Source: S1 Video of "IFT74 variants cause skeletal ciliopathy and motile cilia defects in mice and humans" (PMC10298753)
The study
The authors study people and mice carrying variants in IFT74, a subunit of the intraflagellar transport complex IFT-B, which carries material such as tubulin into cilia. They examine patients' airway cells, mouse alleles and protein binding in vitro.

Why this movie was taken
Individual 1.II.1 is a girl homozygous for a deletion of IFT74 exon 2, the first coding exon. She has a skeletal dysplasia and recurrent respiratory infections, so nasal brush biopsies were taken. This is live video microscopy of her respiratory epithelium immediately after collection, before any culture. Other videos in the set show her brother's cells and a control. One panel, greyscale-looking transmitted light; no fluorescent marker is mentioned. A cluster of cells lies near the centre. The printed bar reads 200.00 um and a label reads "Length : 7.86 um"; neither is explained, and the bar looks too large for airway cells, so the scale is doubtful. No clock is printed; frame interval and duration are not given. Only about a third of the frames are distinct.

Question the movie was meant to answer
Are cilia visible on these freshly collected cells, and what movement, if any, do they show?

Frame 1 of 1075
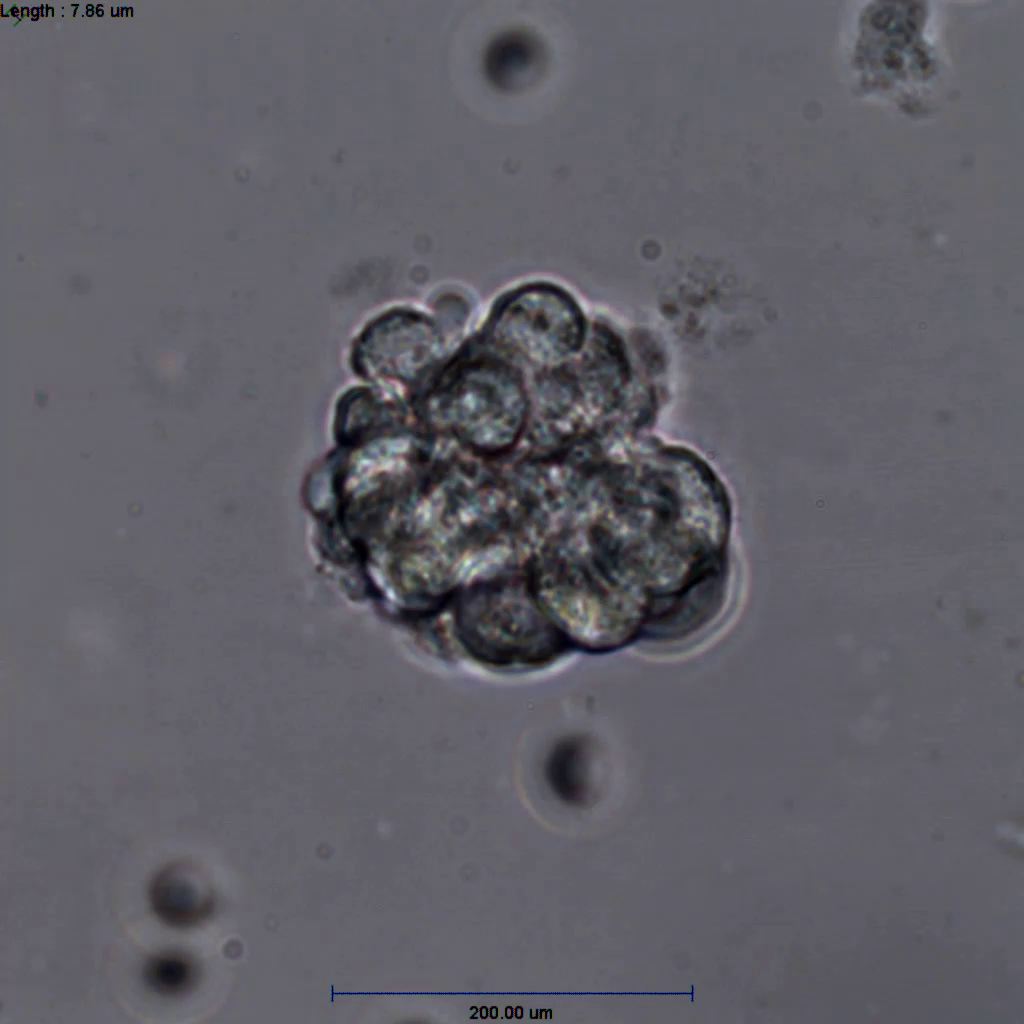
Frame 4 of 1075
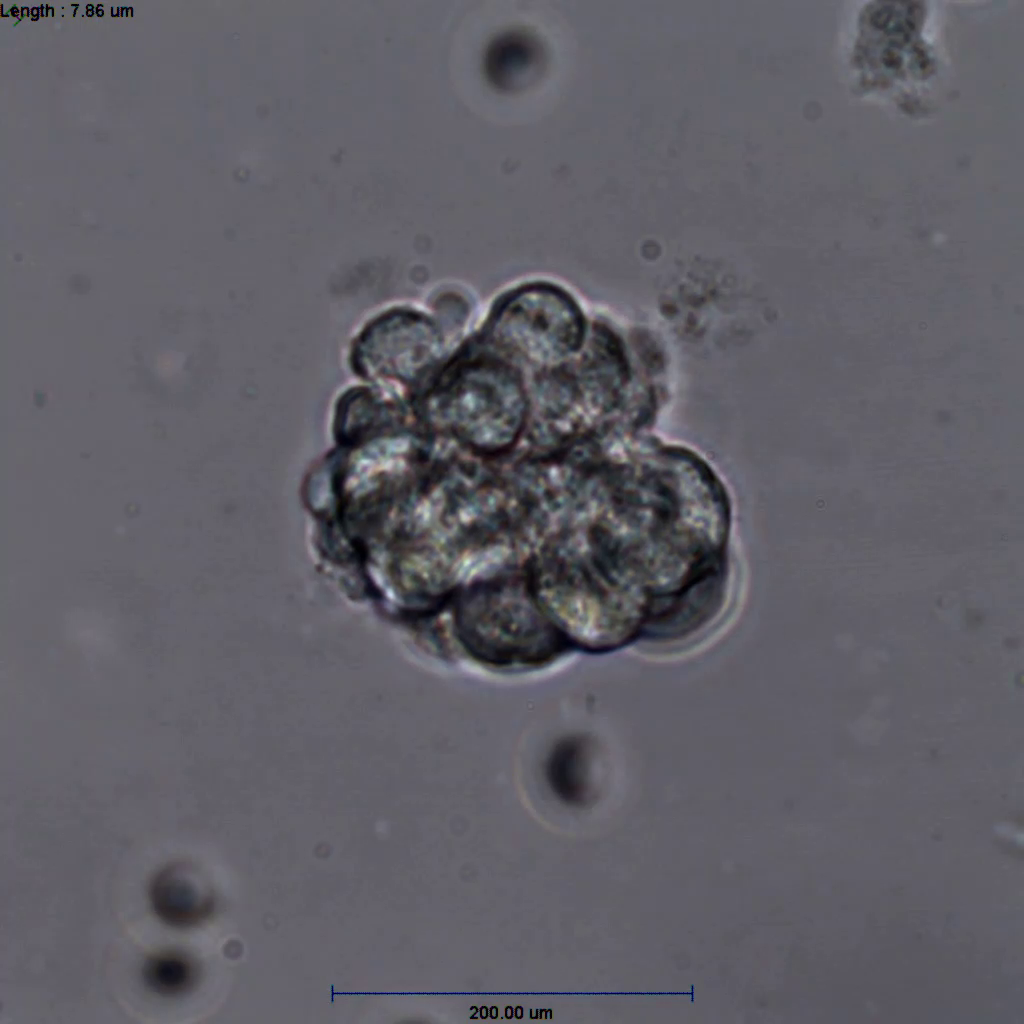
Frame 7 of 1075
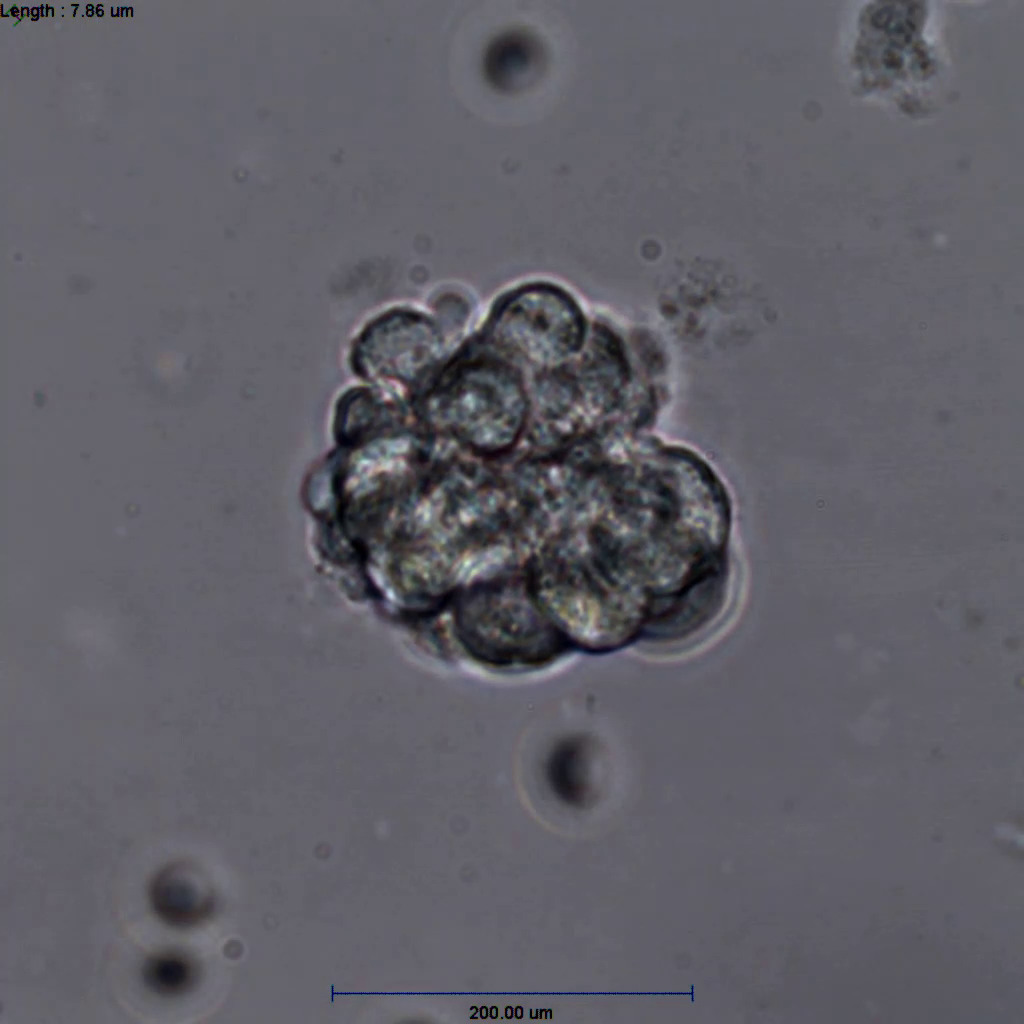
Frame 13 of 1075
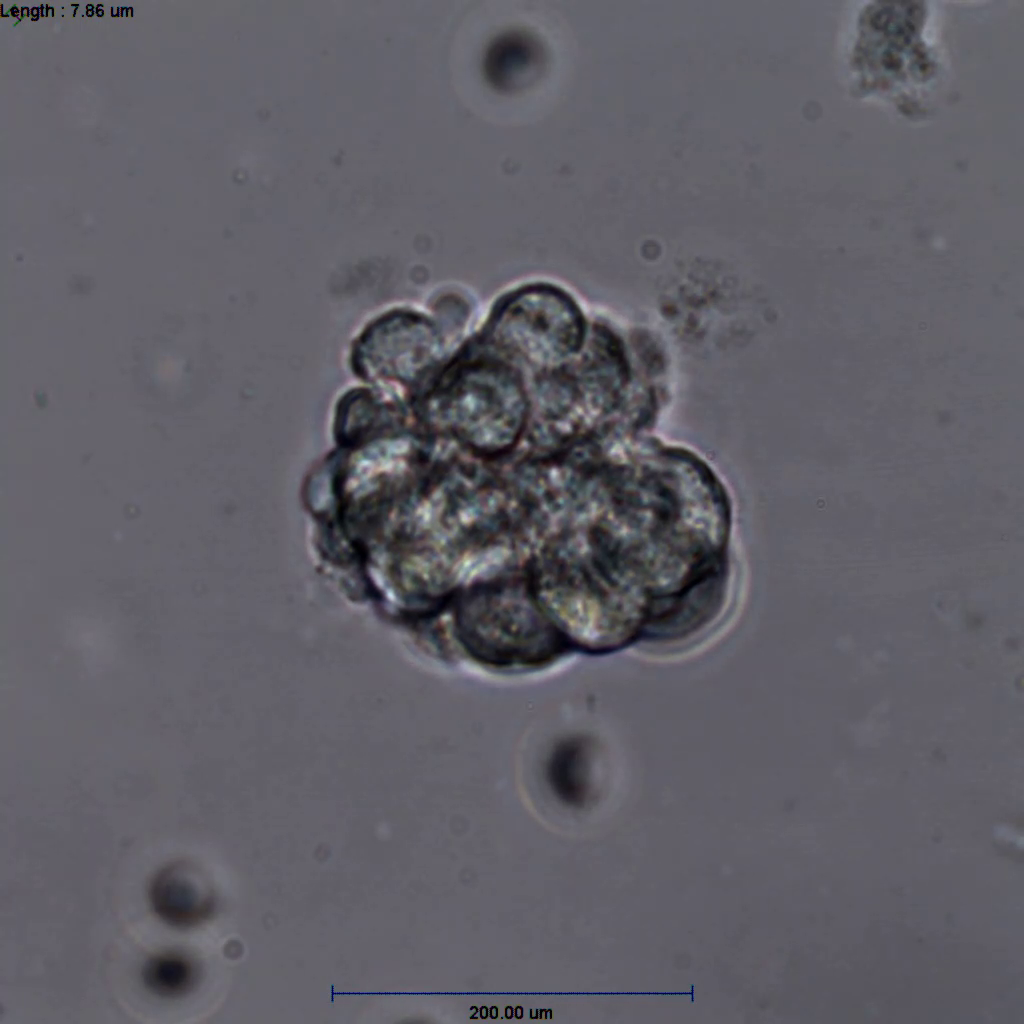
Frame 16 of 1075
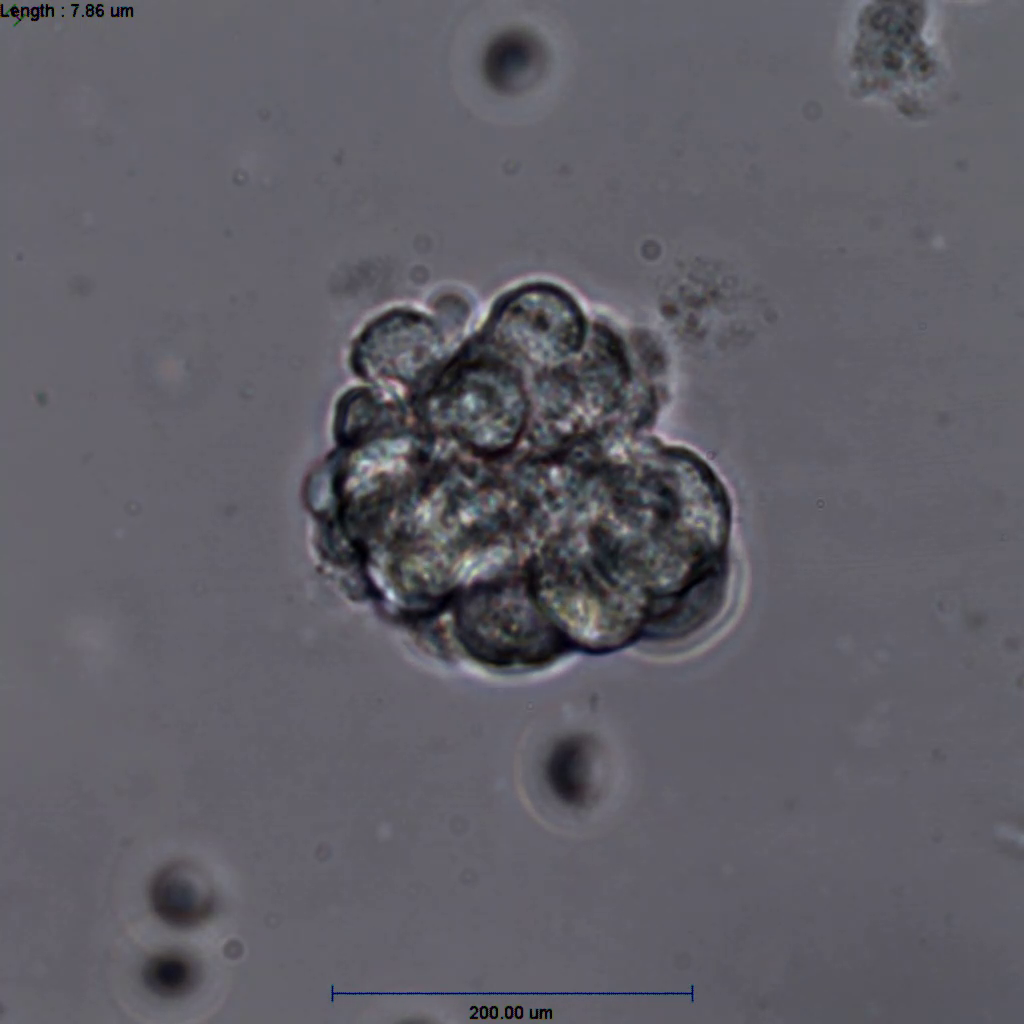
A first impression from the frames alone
Ciliary beating persists in one cell of an otherwise silent cluster. Seen (notes from successive frames): faint short strands on this border swing about once every 10-11 frames from start to end, and no other visible border shows the rhythm. They are near the contrast limit and the contact sheets alone do not resolve them. Established: multiciliated cells in healthy brushings usually show dense beating fringes. Inference: cells homozygous for the same deletion may differ in whether cilia form, perhaps because residual IFT74 from a later start site varies between cells or because cells differ in maturity. Selective loss of cilia to infection or brushing, or simple cell identity and orientation, could give the same pattern. Beating in one cell shows that the sample is alive and that dynein can work in this genotype.

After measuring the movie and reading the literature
Few surviving cilia beat at different paces
In one clump of nasal cells from a girl lacking the start of IFT74, regular beating was detected on only 3 of 36 sectors of the clump's edge, where a few faint hair-like strands kept at least four different steady rhythms.

What could not be tested comes first. No marker shows which cells are multiciliated, the control clip is too short for a rhythm or locking test, and frame timing is unknown. So the cause of the pattern, its normal counterpart and rates in hertz remain open. Everything below concerns one cluster from one patient.

The first reader saw faint strands swinging every 10-11 frames on one cell of a silent cluster. The place is right. After registration and removal of shared motion, strong rhythmic signal is found in 3 of 36 border sectors, all adjacent on the right flank; with a looser threshold, traces appear in 7. By area it is 1,427 of 18,200 flank pixels and none of 241,800 elsewhere. Flank signal added to five other borders is detected at 0.2 of its strength but not at 0.1, so weaker or out-of-focus movement would be missed. One cell cannot be told from two overlapping ones, and some signal lies over the cell body.

The rhythm is not single. Six patches peak between 10.9 and 16.8 file frames, giving at least four distinct rhythms, and all six keep theirs in both halves of the clip. Of 15 patch pairs, 13 show no phase locking beyond chance; two, with overlapping rhythms, exceed the 95% limit but not the 99%. Opposite-phase lobes and faint strands suggest short projections swinging sideways. Ciliary beating is by far the likeliest reading, and would mean that dynein can work in this genotype.

It does not clearly repeat. The brother's fresh sample showed none in the regions searched; his cultured sample has a few slower, wandering border spots, tentative because similar slow peaks are an artefact in the fresh one. The control moves over much of its cluster.

The paper already says that this biopsy had ciliated cells with altered motility. Fig 3 shows sparse short tufts. Fig 6 shows the mouse exon 2 allele with uneven, disordered but still plentiful tracheal cilia, which speaks against sparseness as the whole story. The nearest other paper, on the same deletion, reports short sparse nasal cilia with occasional better ones; I found no beat measurement there.

What is left as new is modest: in this cluster the survivors beat steadily but mostly unlocked. Whether cilia number, wiring of each cilium or brushing explains this is untested. The original high-speed recording, more cells, a matched control and staining of the same cells would decide it.

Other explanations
Vibration, drift or codec as cause of the flank signal: against, different period and spread; under 3%. Drifting or tethered debris: against, narrow peaks over about 61-94 cycles; the small ring may be a passive bleb moved by a cilium; about 2%. Quiet cells never multiciliated or facing away: not testable here; about 35% as main reason for the patchiness. Brushing damage or infection: about 20%; the paper says sparse cilia persisted after six weeks in culture, against infection alone. Quiet borders may carry cilia moving below 0.1-0.2x of the flank signal or out of focus; not excluded. Unequal rhythms could be a feature of any detached or poorly ciliated cell rather than of IFT74 loss; not excluded, no matched control.

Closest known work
Nearest: PMC10586200, opened at search terms: other patients with IFT74 exon 2 deletion, short sparse nasal cilia, only occasional more normal-looking ones; no beat measurement in the passages found. Same: genotype class, sparseness, rare better cilia. Left as new: that in one cluster from one patient the visible survivors beat steadily at several rhythms, mostly unlocked. PMC12065702, opened: Ift140 mutant mouse trachea, short fewer cilia, reduced beat frequency; no within-cell comparison in passages read. PMC4518617, opened: isolated cilium tips tracked in control and PCD brushings; same kind of measurement. PMC9940908, abstract opening only: coordination in dense zebrafish ciliary carpets. PMC4715136, abstract opening only: CCNO/MCIDAS disease with few cilia.

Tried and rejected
Rejected: one common 10-11-frame rhythm; whole-cluster vibration and codec rhythm as causes; conversion to hertz. Band power before removing global modes was dominated by vibration. A large script returned no output and was rerun in parts. S2 slow peaks (31-35 frames) are widespread and treated as artefact, which also makes S3's nearby 31-32-frame spots less certain. A check cycle counts withdrawn for filter bias and replaced by a check.

